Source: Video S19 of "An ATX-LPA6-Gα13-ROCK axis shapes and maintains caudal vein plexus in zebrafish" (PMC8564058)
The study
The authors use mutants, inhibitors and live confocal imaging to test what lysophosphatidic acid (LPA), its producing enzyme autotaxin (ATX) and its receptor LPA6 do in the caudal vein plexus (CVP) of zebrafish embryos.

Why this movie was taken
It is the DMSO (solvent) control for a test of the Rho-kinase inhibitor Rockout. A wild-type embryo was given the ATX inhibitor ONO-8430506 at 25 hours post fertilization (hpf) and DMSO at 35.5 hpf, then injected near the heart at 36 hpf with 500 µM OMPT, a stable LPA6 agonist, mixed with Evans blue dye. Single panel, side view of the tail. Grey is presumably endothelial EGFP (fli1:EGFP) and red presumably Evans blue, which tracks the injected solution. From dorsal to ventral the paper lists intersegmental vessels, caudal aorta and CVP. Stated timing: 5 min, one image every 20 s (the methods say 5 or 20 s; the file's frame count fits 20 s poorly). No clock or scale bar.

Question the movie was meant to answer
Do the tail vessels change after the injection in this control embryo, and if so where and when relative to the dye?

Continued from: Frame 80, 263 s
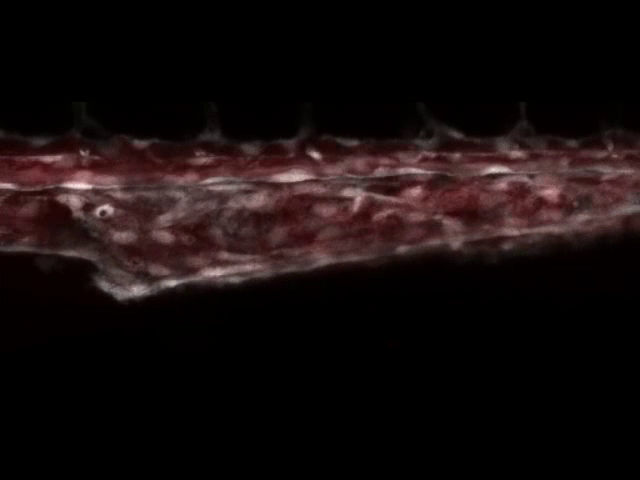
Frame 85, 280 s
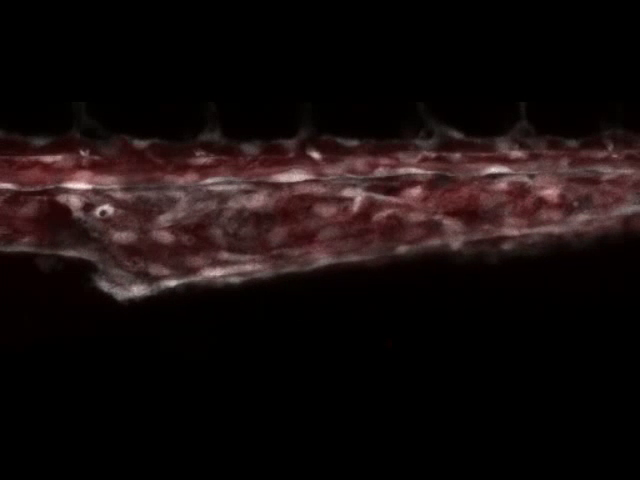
The plexus shows no new response: the ventral wall, blunt corner, endothelial cell bodies, angular struts and aortic walls all keep their positions, and the vein stays narrowed along its visible length. Evans blue also keeps its distribution, strong in the aorta and tailward plexus and weaker in the deep plexus. A second wave of dyed blood, still graded along its path, should have moved trunkward in this time, so this is probably one acquired image held on screen, not stalled flow.

The slight easing of the ventral wall therefore gains no further support here, and the effect of the second wave remains untested. If that wave carries active OMPT and LPA6 still responds, the tailward wall should rise again 20-40 s after the dye returned, as it did the first time. Continued descent would instead suggest falling actomyosin tension, desensitised receptors or too little agonist.

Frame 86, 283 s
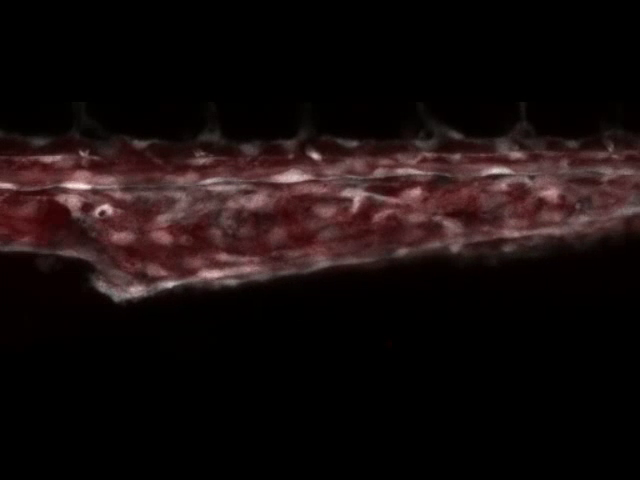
The second wave of dyed blood is moving through the plexus into the trunkward vein, repeating the route of the first. Evans blue rises in the deep plexus and in the vein beyond the blunt corner, while the aorta and tailward plexus no longer gain, so the narrowed channels still conduct and the earlier stillness was probably a held image. The lumen dye is smoother than before, with fewer round dye-excluding patches in the deep plexus, as if the crowded blood cells have partly cleared.

The endothelium keeps easing. In mid-plexus and below the struts the ventral wall descends by another 2-3% of the depth, and at the deep end the change is mostly along the vessel. The corner slides trunkward by several pixels and the ventral cell bodies beside it follow. Mid-depth cells move less, and the ring-shaped cell near the aorta stays put, so this is local shear, not tail drift. The lengthwise shortening seen during contraction is thus partly reversing. Falling actomyosin tension or continued creep under blood pressure could both do this.

The tailward wall shows no second contraction, but only about one acquisition has passed since dye returned, so LPA6 desensitisation cannot be inferred yet.

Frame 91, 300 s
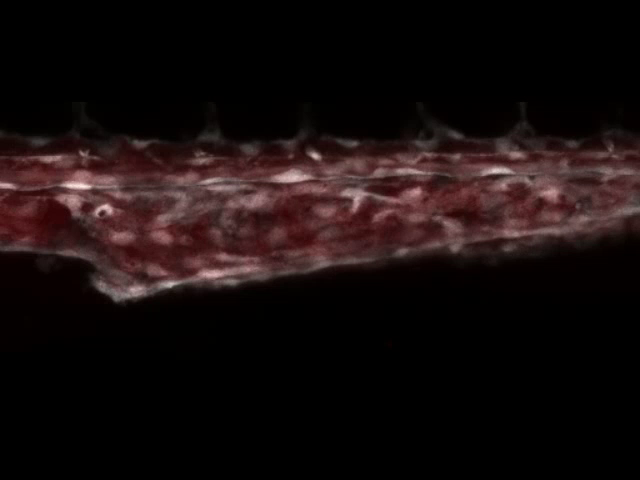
The plexus shows no new response: the ventral wall, blunt corner, endothelial cell bodies, angular struts and aortic walls all keep their positions. Evans blue keeps its distribution too, including the patchy texture between cells in the tailward plexus, which flowing blood should have reshuffled. This is therefore probably one acquired image held on screen, and neither the easing nor the effect of the second dye wave gains new evidence.

The control embryo remains clearly narrower than at baseline: about a fifth of the lost depth has returned in mid-plexus and almost none at the deep end. Narrowing that began 20-40 s after dye reached each region, spread from tailward to trunkward plexus and outlasted the dye fits OMPT acting through LPA6, Rho and Rho-kinase in venous endothelium. The aorta was not spared: it narrowed by about a fifth, earliest near the trunk, but has since regained at least half of that. One embryo cannot separate this from effects of injection or pressure; the Rockout partner and an injection without OMPT would. Whether a second OMPT exposure can renew contraction is still unanswered.

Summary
Blood runs tailward in the caudal aorta and returns through the caudal vein plexus (CVP). At 0 s the CVP endothelium is spread around a deep, little-divided lumen, as expected if ATX inhibition lowers LPA. Dye reaches the aorta by 20 s, the tailward CVP by 40 s and the deep trunkward CVP by 80-100 s. The ventral wall starts to rise at the tail end by 60 s, clearly by 80 s, then in mid-plexus by 100 s and in the deep plexus by 120 s. The deep plexus first swells by about 5%. Ventral cells crowd upward, the trunkward corner draws tailward, and small round dye-excluding bodies, probably blood cells, pack the lumen. Contraction slows from 140 s and bottoms out near 220 s with roughly 30-40% of the depth lost over most of the vein. Dye largely washes out while the vein stays narrow. The wall then eases slightly from 240 s, returning about a fifth of the lost depth in mid-plexus, and dye returns at 263 s without a second contraction by 300 s. Sustained actomyosin tension downstream of LPA6, Rho and Rho-kinase probably explains this.

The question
Yes, the tail vessels change, mainly the CVP. It narrows from tail to trunk, starting 20-40 s after dye reaches each region. The 0, 100 and 180 s frames show the change; 243 and 300 s show it largely maintained after the dye peak. The file holds 16 distinct images, one per 20 s, matching the stated 5 min, so it answers where clearly and when only to about 20 s. It answers why only partly. The next file, presumably the Rockout partner, also swells slightly and then narrows from the tail, but more slowly and less (about 5-20% over most of the vein by 300 s, a third at the tail end). Its dye delivery differs too, so without a matched dye-only injection, OMPT, Rho-kinase and injection pressure cannot be fully separated.

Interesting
1. The aorta responds as well, but differently. It narrows by about a fifth, near the trunk already by 60 s and tailward by 120-160 s, is lifted dorsally in its tailward half, and regains at least half of its lost width by 300 s while the vein stays narrow. It could be contracting briefly, losing pressure or being pulled by the vein. Moderate confidence in the change, low in the cause; measure its diameter in 3D with OMPT, dye alone and *lpa6* mutants.

2. An endothelial cell in the dorsal plexus near the aorta, with a small dark centre from the start, becomes a compact bright ring by about 120 s and stays so to 300 s. It could be a vacuole, a rounding cell or a cell drawn tight around a pillar. The shape is clear, its meaning is not; use high-resolution 3D imaging with membrane and nuclear markers.

3. A faint dye tint at and just ventral to the most tailward wall barely changes from about 160 s, neither washing out with the lumen nor rising with the second wave. A dim endothelial band lies there at 0 s. This favours leakage, uptake or a closed-off channel over a slow channel in the main flow. Moderate confidence; track blood cells and a large dextran there.

